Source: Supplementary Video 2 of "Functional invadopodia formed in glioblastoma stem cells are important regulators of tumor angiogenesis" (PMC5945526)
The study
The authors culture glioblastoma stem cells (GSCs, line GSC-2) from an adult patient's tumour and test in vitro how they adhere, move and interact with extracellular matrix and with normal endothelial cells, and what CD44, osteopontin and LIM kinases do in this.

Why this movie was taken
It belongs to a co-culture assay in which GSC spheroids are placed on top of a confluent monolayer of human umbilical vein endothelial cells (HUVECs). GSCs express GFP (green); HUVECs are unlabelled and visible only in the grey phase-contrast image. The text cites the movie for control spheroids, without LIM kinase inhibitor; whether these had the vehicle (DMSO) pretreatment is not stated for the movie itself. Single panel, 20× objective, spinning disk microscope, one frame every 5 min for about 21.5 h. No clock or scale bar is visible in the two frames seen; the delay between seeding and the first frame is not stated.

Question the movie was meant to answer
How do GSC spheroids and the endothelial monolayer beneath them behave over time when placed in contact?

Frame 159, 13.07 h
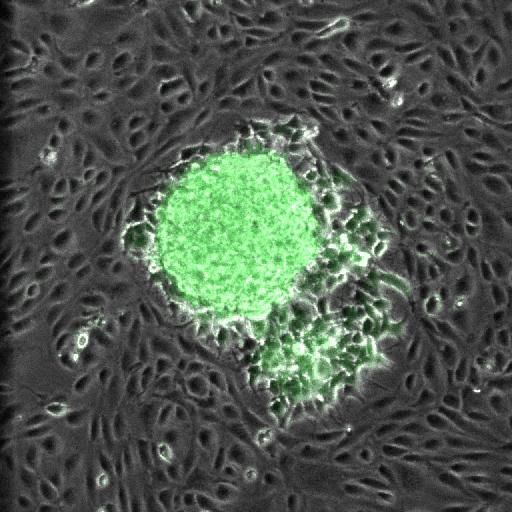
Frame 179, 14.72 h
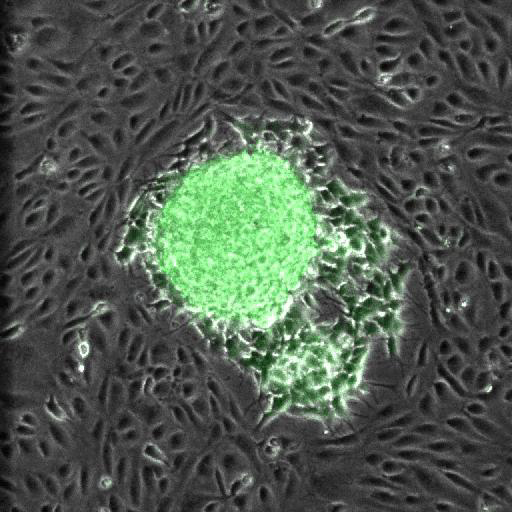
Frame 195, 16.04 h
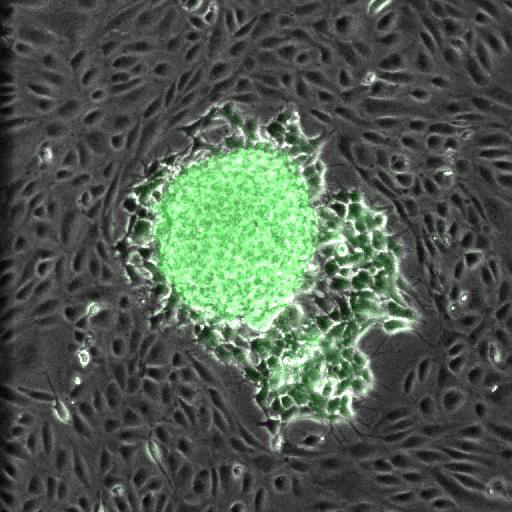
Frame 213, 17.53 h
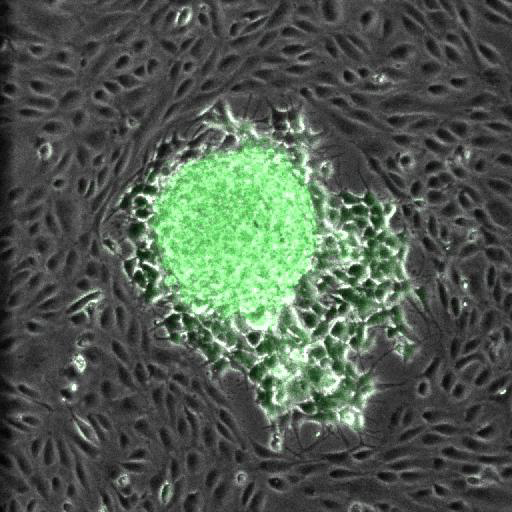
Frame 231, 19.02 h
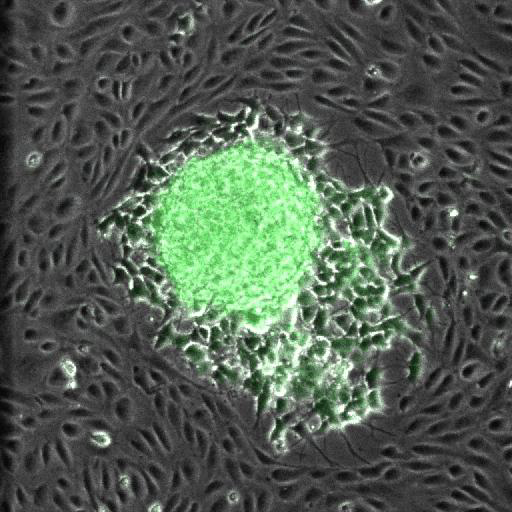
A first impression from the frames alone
Openings recur along lines where separately started outgrowths had fused. Frames: the breach of about 13-14 h lies where the large spheroid's flank sheet met the small spheroid's sheet. The cleft from about 15.7 h lies between the flank sheet and the shoulder cluster, which began as separate outgrowths. The notch and its late hole lie between flank band and small spheroid. Inference: fusion lines may remain mechanically weak for hours, so the sheet keeps a memory of its origins instead of becoming one uniform tissue. The notes treat the openings as a general balance of traction and cohesion and do not explain their positions. These seams are also thin and close to free edges, which could be enough by itself.

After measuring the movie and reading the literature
Two of three named gaps missed fusion lines
Gaps do open and close in the sheet of tumour cells spreading from two merged clumps, but in this one movie two of the three named gaps trace to one clump's own territory rather than the line where the clumps joined, while the third remains unresolved.

Origin labels, replicate fusions, junction stains and a valid test against chance are missing, so nothing here goes beyond one movie with one fusion of two spheroids. Within it, two of the three openings the first reader named do not fit the fusion-line idea; the third is unresolved.

Two clumps of glioblastoma stem cells spread over an endothelial layer and their outgrowths touch at about 4.4-5.0 h. From about 12.6 h gaps appear. A breach opens at frames 153-163, a pit follows at 169-192, the upper cap parts from the flank at about 180-210, and an outer notch forms from about 170, with an enclosed hole at 244-250. These remain after jitter is removed.

I marked the contact line at frame 62 and traced tissue round the openings back to it. By optical flow 98% of points round the breach and 100% round the notch come from the small spheroid's side; 7 of 8 rings traced were at least 98% one-sided, though several sample the same opening. Patch matching agreed on the five rings it was given, and moving the line by 15 px hardly altered breach, pit or notch. By eye, the cell that becomes the notch's outer arm sits on the small sheet's margin beside neighbours it later leaves. The late hole was not traced, but cells can be seen bridging the notch mouth.

Several results go the other way. The cleft's best-closed tracks give an upper bank 64-71% from the shoulder and a lower bank 82-100% from a middle outgrowth, so it may lie on a border, although with no flank cells it is not the flank/shoulder join described. One small gap was mixed by optical flow, 88% or 73%, but 100% by patch matching. The breach centre is only 20 px from the tracked seam and its tip is closer. My comparison with random sheet points is set aside because false seam pixels may have entered it. Most rings closed the backward-forward loop for under half of their points, and cells leaving the large spheroid's rim could be misassigned. A further opening at the top left was not traced and may lie between two outgrowths, though it was bare ground before enclosure.

The paper outlines the whole patch as one invasion area. Holes in contractile sheets without a join are known; merged epithelial sheets keep unmixed borders. Transient gaps and enclosures in a loosely cohesive sheet fit best. Why they open is untested.

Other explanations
1. Weak fusion seam with memory (first reader): about 18%. For: 1 of 3 named openings, the cleft, may follow a shoulder/middle border; the breach tip and one small gap lie near the seam. Against: 2 of 3 named openings have nearly one-sided ancestry, and the cleft has no flank ancestry, so it is not the flank/shoulder join as stated.
2. Geometry: thin necks and concave free edges open or are enclosed whatever their origin. Part of the best explanation, about 40%. For: notch, cleft and enclosed holes are at edge concavities. Against: the breach opened inside the sheet. Not tested statistically.
3. Local loss of contact between migrating cells anywhere. Part of the best explanation, about 30%. For: scattered short openings. Against: small detections depend on threshold.
4. Segmentation, focus or jitter artefact: about 3% for the main openings; bare ground and fibres are visible by eye. About 9% is left for causes not considered.

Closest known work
Nearest opened: PMC10008632 (passages): contractility opens holes in flat smooth-muscle sheets, with nucleation related to local cell-density fluctuations. Same: spontaneous holes in a cell sheet, no fusion line needed. Different: smooth muscle, and the holes lead to 3D clusters. 
PMC9276766 (opened, passages): colliding homotypic MDCK and MCF10A sheets do not mix. Same: the line where separate sheets meet. Different: epithelial, dyed by origin; no reopening in the passages read. 
PMC11525174 (not opened, abstract): rupture strength of epithelial monolayers. PMC5988567 (not opened, abstract): contact inhibition of locomotion in neural crest. 
Left as new: only the setting, glioblastoma spheroid outgrowths on HUVECs. No paper on reopening along former fusion lines was found in two searches, which is weak evidence of absence.

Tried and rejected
The comparison with chance is not relied on. Breach to seam was 19.8 px against a sheet median of 21 px, but seam pixels came from a lineage map whose polygon ends inside the field; at frame 178 the 'nearest seam' fell at x356,y398, the bottom of the grid, which is not the fusion line. The 56.5 px distance there is discarded, and the sheet median may be too small, which would make the breach look less close than it is. Distances at frames 165 and 171 (29.7, 36.1 px) are not relied on either. The list of 35 openings was rejected as a count: many are short, threshold-dependent or split. Tracing the cleft to frame 62 closed for 21 of 282 points and was replaced by frame 122. A single-strip drift estimate was noisy and replaced by a four-strip median. Supplementary Video 1 was rejected as a control.

